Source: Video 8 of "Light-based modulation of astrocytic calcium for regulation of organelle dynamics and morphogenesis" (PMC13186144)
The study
The authors use brief mercury-lamp illumination to change calcium activity in cultured primary astrocytes (rat cortical cultures), film calcium and labelled organelles together in living cells, and ask how different calcium patterns relate to organelle transport and to the growth of astrocyte processes.

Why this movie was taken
It is one of a series in which different organelles are filmed under the same illumination protocol, a 4-s low-power exposure (7.3–9 mW, GFP filter) used to evoke local calcium spikes. Here the organelles are early endosomes, marked with mCherry-Rab5 (magenta). The calcium sensor GCaMP6f is green, brighter when calcium rises. It is a single panel, a narrow strip; the matching figure analyses segments of astrocytic processes. Zeiss Airyscan Fast imaging, one frame every 0.5 s; the printed clock runs from 103 s to 121 s. Where the lamp exposure falls relative to this clock is not stated. Scale bar 5 µm.

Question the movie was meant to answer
How do early endosomes behave during local calcium activity evoked by brief illumination, and does their movement change in any way over the clip?

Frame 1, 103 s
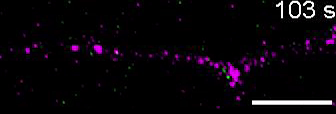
The astrocyte has sorted its early endosomes into a single file along a thin process, and calcium there appears to be near rest. Rab5, the small GTPase tagged here with mCherry, recruits effectors in its GTP-bound form that tether and fuse endocytic vesicles, so each punctum is probably a young endosome, or several too close to resolve, carrying freshly internalised receptors and membrane. In other cells, dynein and kinesins carry such endosomes along microtubules in short, often reversing runs separated by long pauses. Calcium could alter this by changing motor attachment, the cytoskeleton or endocytosis itself; the experiment asks whether lamp-evoked local spikes do so.

The endosomes range from faint specks to a few large bodies, and the densest group sits where the process bends and seems to give off a short side branch, a plausible site for cargo to pause or fuse, though one frame cannot show whether they are held there. GCaMP6f does not outline the process; its signal is limited to small spots, the clearest beside that endosome cluster. These could be a tiny calcium microdomain, but similar isolated specks lie outside the process, so noise is possible. Motility cannot be judged yet, nor whether the lamp has already fired.

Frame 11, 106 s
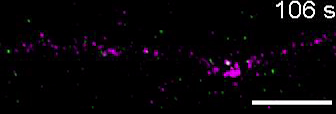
The process holds a pool of early endosomes at its bend while one larger endosome on the long limb begins to creep toward it. The Rab5 mass stays within about a micron of the same spot throughout, supporting the earlier idea of a pausing site. Its outline changes from one half-second sample to the next: endosomes line up in a streak leading into it, then spread into short arms, then gather into a flatter mass. Short motor-driven runs, jostling and tethering could all contribute, but at this sampling and signal level individual pool members cannot be followed, so fusion or net direction there is unproven. Puncta recurring below the bend make a side branch there more likely.

Farther along, two compact endosomes behave differently. The outer one is lost, by dispersal or movement out of focus. The other, about 8 µm from the junction at first, recurs in each sample slightly nearer, ending about 0.8 µm closer, a slow advance of roughly 0.4 µm/s that could be halting motor transport.

GCaMP6f shows no sustained or spreading calcium rise. A bright spot overlaps Rab5 beside the pool at 106 s, but similar specks still flicker outside the process, so this motility cannot yet be tied to a calcium spike.

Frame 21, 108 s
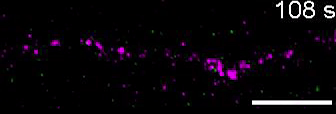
The astrocyte keeps its main early-endosome pool at the bend while a larger endosome on the long limb advances toward it and then stops. The broad pool at 106 s becomes more compact, extends along both limbs by 107 s, and at 108 s sits about a micron from an elongated endosome group on one side. Carriers may be leaving the pool along microtubules, but that group could equally be endosomes already on that limb that bunched together. A gap between the groups does not prove fission.

Farther along that limb, the creeping endosome gains another half micron, though it is faint at one sample, then stays in place for about the last second at roughly 7 µm from the junction. Movement followed by a pause, with calcium at rest, fits a carrier that engages motors intermittently. The smaller puncta around it change too fast to track.

The bright GCaMP6f spot beside the pool does not persist, and only scattered flicker follows, so neither a local calcium spike nor a calcium-linked change in motility is evident. Puncta below the bend are weak in this interval, but Rab5 has been denser there than elsewhere off the process since the start, so a side branch remains likely.

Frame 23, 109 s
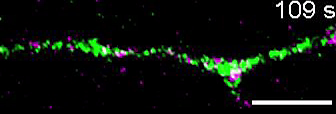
The astrocyte's process now fires: cytosolic calcium rises along its whole visible length of about 20 µm within a single half-second sample. GCaMP6f goes from scattered flicker to outlining the process, some twentyfold above rest on this display and clipped at its brightest points, while the surroundings stay as dark as before, so this is not lamp glare across the field. ER release through IP3 receptors is the likeliest source, because in the same study lamp-evoked local spikes are reported lost in astrocytes lacking those receptors; membrane calcium entry could still contribute here. No wavefront is caught, so a fast wave and near-simultaneous release at several sites both remain possible. The signal is strongest at the bend and in one stretch of the long limb 7 to 10 µm away, which could mark release hotspots or simply thicker cytoplasm.

GCaMP6f also extends below the bend, where the flanking background has none, so a side branch of the same cytoplasm very probably runs there.

The Rab5 pool stays at this junction, partly overlapped by calcium signal. Smaller endosomes remain along both limbs but mostly cannot be matched across the jump, so no transport response is established yet.

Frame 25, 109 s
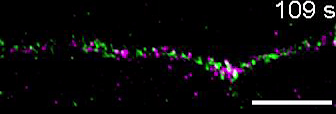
The calcium rise is already subsiding: within about half a second GCaMP6f has dropped to roughly 40% of its peak but still traces the process in pieces, above the scattered flicker before the spike. Pumps, probably SERCA and plasma-membrane calcium ATPases, together with buffering and diffusion, could be clearing cytosolic calcium after release or entry slows. GCaMP6f itself falls by half in about 0.06 s at 37 °C but needs about 0.3 s at 20 °C in vitro (PMC5138832), so in a cool dish the sensor would account for much of this decay. The drop is quick for an astrocyte transient and uneven, with stretches keeping anywhere from a tenth to two thirds of their signal, yet it forms no ordered front. The branch below the bend loses about two thirds of its signal too.

The Rab5 pool stays at the junction but spreads into short arms, with puncta now where the brightest calcium patch had no visible Rab5. Bright GCaMP6f could have hidden endosomes there, and similar reshuffling occurred before the spike, so this is not yet a calcium response. On the long limb, the compact endosome is only about 0.2 µm nearer the junction, so there is no sign of wholesale mobilisation.

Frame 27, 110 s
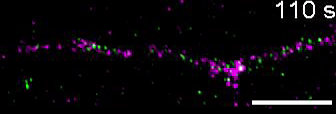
The process has cleared most, but not all, of its calcium about a second after the peak. GCaMP6f is down to roughly a tenth of its peak rise, yet it still runs as a beaded row along the short limb, at the junction and in the bright stretch of the long limb, about three times the resting level. Continued extrusion and ER reuptake would explain this, provided release or entry has stopped. So brief an event fits a small, self-limiting release better than a sustained astrocyte wave. A 4-s lamp exposure should brighten the sensor for several seconds, so the lamp is an unlikely direct cause of this signal.

The Rab5 pool remains at the junction, now a denser mass with two puncta roughly a micron below it and a fainter one farther down. These lie where GCaMP6f extended during the spike, strengthening the case for a side branch; endosomes may be entering it, but no track shows that. On the long limb, the compact endosome has shifted another 0.2 µm toward the junction, so its slow approach has resumed after the pause, by less than half a micron since the spike began. Clear arrest or mobilisation is not seen.

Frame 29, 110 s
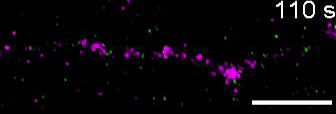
The process finishes clearing its calcium, about 1.5 s after the peak, while its early endosomes bunch into fewer, more compact groups. GCaMP6f has lost the beaded row that followed both limbs half a second ago. The remaining specks are somewhat denser along the process than outside it, as they were before the spike, which probably reflects resting sensor in the cytoplasm.

At the junction, the Rab5 pool draws in from a ragged mass with a side arm to a rounder body about a micron wide. Short runs converging there, or tethering, could do this, but fusion is unresolved. One punctum stays below it, supporting the side branch. On the long limb, the creeping endosome holds where it was half a second ago, about 6.5 µm from the junction, and a brighter group appears ahead of it within about half a micron of earlier, weaker endosomes, a distance one motor run could cover. The short limb loses most of its puncta, too many to have all travelled away in half a second, so defocus or weak signal is likelier. Similar compaction preceded the spike, so a calcium effect remains unproven.

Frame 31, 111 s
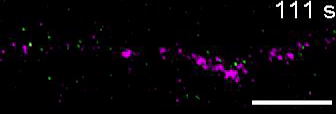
The process keeps its Rab5 pool at the junction, but the pool loses its rounded shape as endosomes line up along the first 2 to 3 µm of the long limb, almost joining it. Small carriers may be leaving or approaching along microtubules there, although endosomes already lay on that stretch and a short shift by several could close the gaps. The compaction half a second ago has not lasted, so it now looks like ordinary reshuffling.

Farther out, the creeping endosome, loose a moment ago, becomes one compact body in the same place, while the brighter group ahead of it loses more than half its signal. On the short limb, several puncta reappear about 3 µm from the pool. Early endosomes in other cells can cover a few micrometres at up to 6 µm/s (PMC3167862), so arrival is not excluded, but puncta here cannot be matched from one sample to the next, and a return to focus or stronger signal explains several appearing at once more simply.

GCaMP6f shows only isolated specks, two of them beside the pool, with no renewed spike. The side branch holds few endosomes at this moment, which is what intermittent traffic along it would give.

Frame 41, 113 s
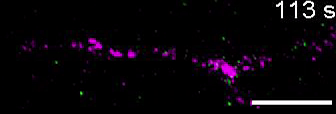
The process keeps two kinds of early endosome apart: a few bodies that can be followed and many smaller carriers that change too fast to track. On the long limb, the compact Rab5 body that had been creeping toward the junction now rests about 6 µm from it, moving no more than about 0.2 µm in 2.5 s. It may be tethered to cytoskeleton or ER or held by opposing motors; since the same body advanced about 1.8 µm before stopping, this is a pause within a slow approach, not a fixed anchor.

The junction pool also stays put. It tightens, gains a second mass about 1.5 µm away on the long limb, and ends as one elongated body. Short converging runs and tethering fit this, but its outline in one sample predicts almost nothing about the next, so these shapes may be rapid jitter and weak signal rather than a sequence of movements; fusion remains unresolved.

Puncta recur below the pool, up to 2 µm away, again marking the side branch. Endosomes may be moving along it, but none is tracked. Puncta on the short limb line up and then thin out, too quickly to follow.

GCaMP6f shows only specks, some beside the branch, with no second spike. Several seconds after the transient, endosomes show neither lasting arrest nor mobilisation.

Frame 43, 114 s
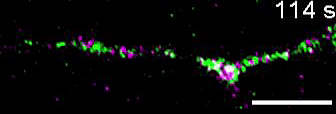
The process fires a second time, about 5 s after the first spike: within half a second, GCaMP6f goes from scattered specks to tracing both limbs in a beaded line while the surroundings stay dark. The rise is about 60% of the first and unevenly shared: the junction and short limb reach roughly two thirds or more of their earlier level, the long limb only 30 to 50%. Incomplete refilling of the ER, or a site of origin nearer the junction, could explain this, and an interval of seconds would allow release channels to recover; renewed membrane entry is an alternative. Again no wavefront is caught. The junction is strongly lit both times, fitting a recurrent release site or simply thicker cytoplasm. A single 4-s lamp exposure cannot produce two separate brief rises as direct light, so both are taken as calcium.

The Rab5 pool stays at the junction and overlaps much of the calcium signal, but loosens from one elongated body into a patchier mass. The compact endosome on the long limb moves only about 0.2 µm, so it probably remains paused. Puncta persist below the junction, where GCaMP6f extends only slightly. Endosomes show no wholesale mobilisation as this spike rises.

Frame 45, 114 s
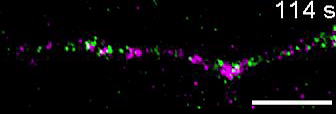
The process is already losing its second spike, but not everywhere at once. Within about half a second GCaMP6f falls to 15 to 40% around the junction and to less on parts of the short limb, while the stretch of the long limb 6 to 10 µm out keeps 70 to 100% of its signal and the far short limb over half. Calcium could have arrived later on the long limb, as a spread from the junction would give, or could be cleared more slowly there; the first spike showed no such lag, and one sample cannot separate these. That stretch was also bright in the first spike, so release sites or thicker cytoplasm may lie there.

The Rab5 pool holds its place at the junction as a denser mass, while a distinct group appears about 2 µm along the long limb. Mixed Rab5 and calcium signal already lay on that stretch, so short outward runs or local bunching of resident endosomes are both possible. Where one compact body rested about 6 µm out, there are now two side by side, the second about half a micron nearer the junction, so the resident may be starting to move or a neighbour may have joined it. Similar tightening occurred between spikes, so no calcium-specific transport response is shown.

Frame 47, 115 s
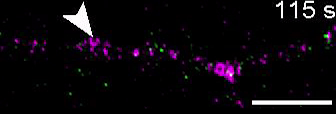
The process nearly completes calcium clearance after its second spike, and early endosomes now occupy the stretch that was among the last to dim. About 8.5 µm out on the long limb, the GCaMP6f remnant has gone and a branched Rab5 group about 1 µm across is exposed. The authors' arrowhead points to it, presumably as the endosome to follow. Some Rab5 already lay there under the calcium signal, so local gathering is likelier than long-range arrival; one frame shows no direction. Clearance there was delayed only briefly, which argues against lasting release; small remnants persist about 5 µm out on the long limb and at the far end of the short limb.

The compact body on the long limb is single again and lies about 0.4 µm nearer the junction than its long resting place, so its pause has ended and the slow approach has resumed. In the junction pool, Rab5 forms a ring about 0.7 µm wide; one enlarged endosome with Rab5 on its limiting membrane would look like this, but so would small endosomes around a gap, and the pool's outline changes at every sample. Puncta about 2 µm below again mark the side branch.

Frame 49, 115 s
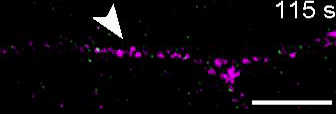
The process now gives its first candidate for a fast directed endosome run, toward the junction, just after the second calcium spike cleared. The branched Rab5 group about 8.5 µm out is gone, leaving a thin row of puncta, and a bright compact body sits beneath the authors' arrowhead, which has advanced with it about 1.6 to 1.9 µm. If this is the same endosome, it covered that in half a second, at over 3 µm/s. Early endosomes in other cells do reach such speeds in brief dynein-dependent bursts (PMC3167862), so speed alone does not rule it out. Identity is the weak point: a branched group became a compact body between two samples, and a nearer punctum moving less than 1 µm, or local bunching, would look the same. The body about 6 µm out stays put as a close pair, so any mobilisation is selective.

In the junction pool, the ring gives way to a compact mass and separate bodies, so it was too brief to support an enlarged endosome. Puncta leading down from it support the side branch. The last GCaMP6f remnant on the short limb has cleared too. One run after a spike does not show that calcium triggered it.

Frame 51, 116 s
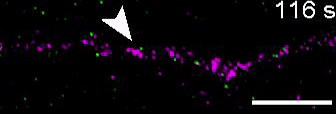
The process brings the marked early endosome up against the resident group about 6 µm from the junction, if the candidate run is real. The compact body's old position is empty, and the authors' arrowhead has advanced about 0.6 µm toward the junction, over one elongated Rab5 group nearly 1 µm long. A shift of 0.6 to 1 µm in half a second implies roughly 1 to 2 µm/s, within the range of dynein or kinesin. However, the group is centred where two resident puncta already lay, so those may simply have bunched while the marked body dimmed or left focus. Docking or fusion is unproven, and without knowing where the soma lies, the motor cannot be named.

The junction pool loosens, with separate bodies at the base of each limb, while puncta below it scatter, leaving the side branch nearly empty for now. GCaMP6f shows only specks, so this motion continues with calcium near rest.

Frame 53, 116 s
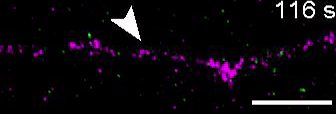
The process advances the Rab5 group under the authors' arrowhead by roughly another third of a micron toward the junction, which may be the resident's own slow approach rather than the fast run. The arrowhead moves about 0.6 µm, or 1 µm/s, but the brightest Rab5 beneath it shifts only 0.3 µm, from where the resident group already lay. Slow creep of that resident has carried it inward since before either spike, so the marked carrier could be passing it, drawing it along, or indistinguishable from it.

The group is now smaller and dimmer, with no separate body left at the old resting place about 6 µm out. Lasting fusion of carrier and resident would be expected to leave a brighter body, so it looks less likely, although signal here fluctuates from sample to sample. Behind it, brighter Rab5 groups gather 8 to 9.5 µm out, so the limb is not moving as a whole.

The junction pool regathers from separate bodies into one mass. GCaMP6f shows only specks, so inward movement continues after the second spike, but whether calcium started any of it remains open.

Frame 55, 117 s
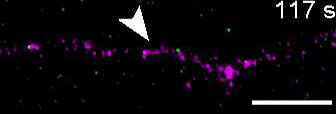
The process still seems to be carrying early endosomes toward the junction, now about 2 s after the second calcium spike cleared, but at two different paces. The authors' arrowhead advances another 0.5 µm, about 1 µm/s. The Rab5 signal beneath it is now a streak about 1.5 µm long, brightest at its rear, and that rear has moved only 0.2 to 0.3 µm, continuing the resident's slow approach at about half a micron per second. A carrier stretched along its microtubule would look like this, but so would the resident lining up with other endosomes ahead, so the faster speed depends on which part is followed.

Behind it, the two groups 8 to 9.5 µm out break into smaller puncta, so the gathering there was brief. The junction pool contracts to a core under 1 µm wide, with endosomes strung along both limbs and two puncta below, again marking the side branch. GCaMP6f shows only specks, including one touching Rab5 on the long limb, but others outside the process look alike. The movement therefore needs no ongoing calcium rise.

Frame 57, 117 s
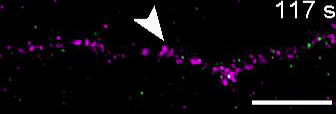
The process leaves part of the marked early-endosome group behind while the authors' track continues toward the junction. The Rab5 streak separates: a compact body stays within about 0.1 µm of the streak's bright rear, and a brighter clump lies about 1.2 µm ahead, beneath an arrowhead that has advanced 0.9 µm. If the track is right, the endosome is now moving at about 2 µm/s, still possible for dynein or kinesin. However, faint Rab5 already lay at the clump's position, so a resident may have brightened there. A stretched carrier could have split, but the single carrier I suggested last time now looks less likely than several endosomes in line.

The junction pool loosens and loses most puncta below it, while Rab5 gathers into a compact body about 2 µm along the long limb. GCaMP6f specks appear within the pool and along the far short limb. They could be small local calcium rises, but isolated specks elsewhere look similar, and no third spike is established.

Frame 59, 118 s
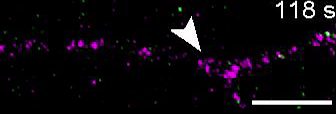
The process may have brought the marked early endosome to within about 2 µm of the junction pool, but this step is the least secure since the first. The authors' arrowhead advances about 2.4 µm in roughly half a second. The clump it marked is gone, leaving only faint puncta on that stretch. One endosome making the whole trip would need nearly 5 µm/s, which early endosomes in other cells reach only in their fastest bursts (PMC3167862). No intermediate position was sampled, and the compact body already about 2 µm from the junction could instead have shifted 0.4 to 0.8 µm and become the new target, while the old clump scattered or left focus.

The body left behind on the long limb holds position within about 0.1 µm, now as a small cluster, so transport remains selective. The pool's core becomes denser, and Rab5 puncta return 1.5 to 2 µm below it, in the side branch. GCaMP6f specks touch Rab5 there and along the short limb, but equally bright ones lie outside, so no third spike is evident.

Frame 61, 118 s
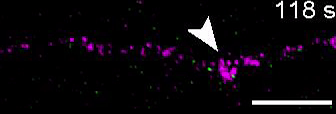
The process appears to deliver the marked early endosome to the junction pool, the most plausible end yet to the candidate run. The authors' arrowhead advances about 1 µm, roughly 2 µm/s and within motor range. The two Rab5 bodies it marked leave only faint puncta, while the pool gains an upright arm on the side facing them. Arrival and tethering would explain this, but the pool often changes shape within half a second, so its own members could have formed the arm. Fusion is unresolved.

Behind it, the slowly approaching body fades to about half its signal but is still within about 0.15 µm of its place, and a brighter one appears about 1.4 µm nearer the junction. Because Rab5 remains at the first site, part of a cluster may have moved on, or faint residents ahead may have gathered; a wholesale jump of the resident is not needed.

Most Rab5 below the pool is gone. GCaMP6f shows specks beside and within the pool but does not outline the process, so no third spike is evident, and calcium near rest still accompanies transport.

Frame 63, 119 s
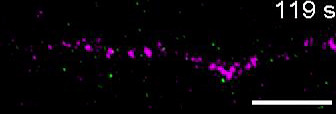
The process now has its early endosomes spread along both limbs at the junction, so the marked carrier can no longer be told apart from the pool, and the authors' arrowhead has gone. Their run probably ends here by merging into the crowd, but lost signal is equally possible. The upright arm I read as a possible arrival is gone, and Rab5 now forms a V following the bend, with a body about 1 µm up the long limb. The arm may have tilted or spread along microtubules; so short-lived a shape is weak evidence for tethering.

On the long limb, the slowly approaching endosome is bright and compact again, about 0.2 µm nearer the junction than its position over the last two seconds, while the brighter spot that had appeared ahead of it fades. It therefore probably never left, and neither a fast forward move nor a reversal is required. A body 8 to 9 µm out and one on the short limb barely shift.

GCaMP6f shows only specks, so no third spike accompanies this reshuffling.

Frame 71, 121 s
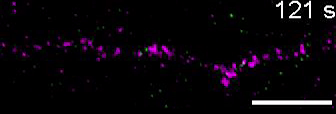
The process ends the clip with calcium near rest, its pool still at the junction and one early endosome still creeping toward it. On the long limb, that Rab5 body advances a further third to half a micron, ending about 5 µm from the junction; it began more than 8 µm away. Its average pace, about 0.2 µm/s with pauses of up to a few seconds, suits a carrier that is repeatedly tethered or held by opposing motors between short runs. It also moved before the first spike and moves now without one, so a calcium rise is not needed for it.

GCaMP6f shows only specks, a few briefly overlapping Rab5 in the junction pool, and never outlines the limbs. The third spike that a regular 5-s rhythm would have predicted around 119 s has not come by 121 s, so the two spikes look more like irregular local events than a steady oscillation.

The pool loosens from its V, regathers into compact bodies and ends with a lobe about half a micron below its core, facing the side branch. Endosomes may be entering it, but no track shows that. The one fast candidate run followed a spike, but the clip does not show that calcium caused it.

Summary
This astrocyte process keeps its early endosomes in a persistent pool at a branch point, with smaller Rab5 carriers along both limbs. Microtubule motors, tethering and pausing probably maintain this arrangement, though none is labelled. From 103 to 108 s, calcium stays near rest. At about 109 s, GCaMP6f outlines the whole visible process within one half-second sample, falls to about 40% in the next and is at rest about 1.5 s after the peak. A second spike about 5 s later is weaker, about 60% of the first; the long limb reaches only 30–50% of its earlier level and, 6–10 µm out, dims later than the junction. Neither shows a clear front. ER release is the likelier source, since the same study reports that lamp-evoked local spikes are lost without IP3 receptors. The pool holds its place throughout. One larger Rab5 body on the long limb creeps about 3.4 µm toward it from 103 to 121 s, with pauses. From about 115 to 118 s, an arrowhead-marked endosome appears to run some 7 to 8 µm to the junction. No third spike follows.

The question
The movie answers this partly. The pool neither disperses nor visibly stops through either spike, and the sample-to-sample persistence of Rab5 on the long limb is similar before, between and after them. The trackable body advances before the first spike, moves a little during it, pauses, then advances again around and after the second and at the end without one, so calcium rises are not required for its movement. The marked run, averaging about 2 µm/s, follows the second spike with GCaMP6f near rest. Its speed is possible, because early endosomes elsewhere reach 6 µm/s over 3 µm (PMC3167862), but identity is uncertain: its slow middle steps coincide with the creeping body, and its jumps near 115 and 118 s may switch endosomes. Most small carriers cannot be followed at all. With one process, unknown lamp timing and no unstimulated control, the movie cannot show that calcium triggered the run. The study's companion videos report that BAPTA-AM blocks early-endosome traffic into bleached distal processes, so a calcium requirement is plausible but is not tested here.

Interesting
1. One Rab5 body moves steadily inward at about 0.2 µm/s on average, pausing for up to a few seconds, while the pool stays fixed. It could be a larger endosome held by opposing motors or tethers between runs. I am fairly confident of the movement, less so that it is always the same endosome. Sparse photoactivated Rab5, labelled microtubules and dynein inhibition would test this.

2. The second spike is weaker and fades later on the long limb than at the junction. It could start near the junction and spread, meet partly emptied stores, or be cleared unevenly. My confidence is high for the smaller size, low for the spread, because the first peak was clipped and sampling is 0.5 s. Faster imaging with an ER calcium sensor and recorded lamp timing would help.

3. The pool stays at the junction and Rab5 recurs below it, where GCaMP6f also extended in the first spike. This could be a sorting or waiting site at a branch. I am confident of the pool and fairly confident of the branch. Its outline in one sample predicts little about the next, perhaps slightly more before the first spike than after, so reshaping there may be jitter or weak signal; faster imaging with brighter labelling would tell.

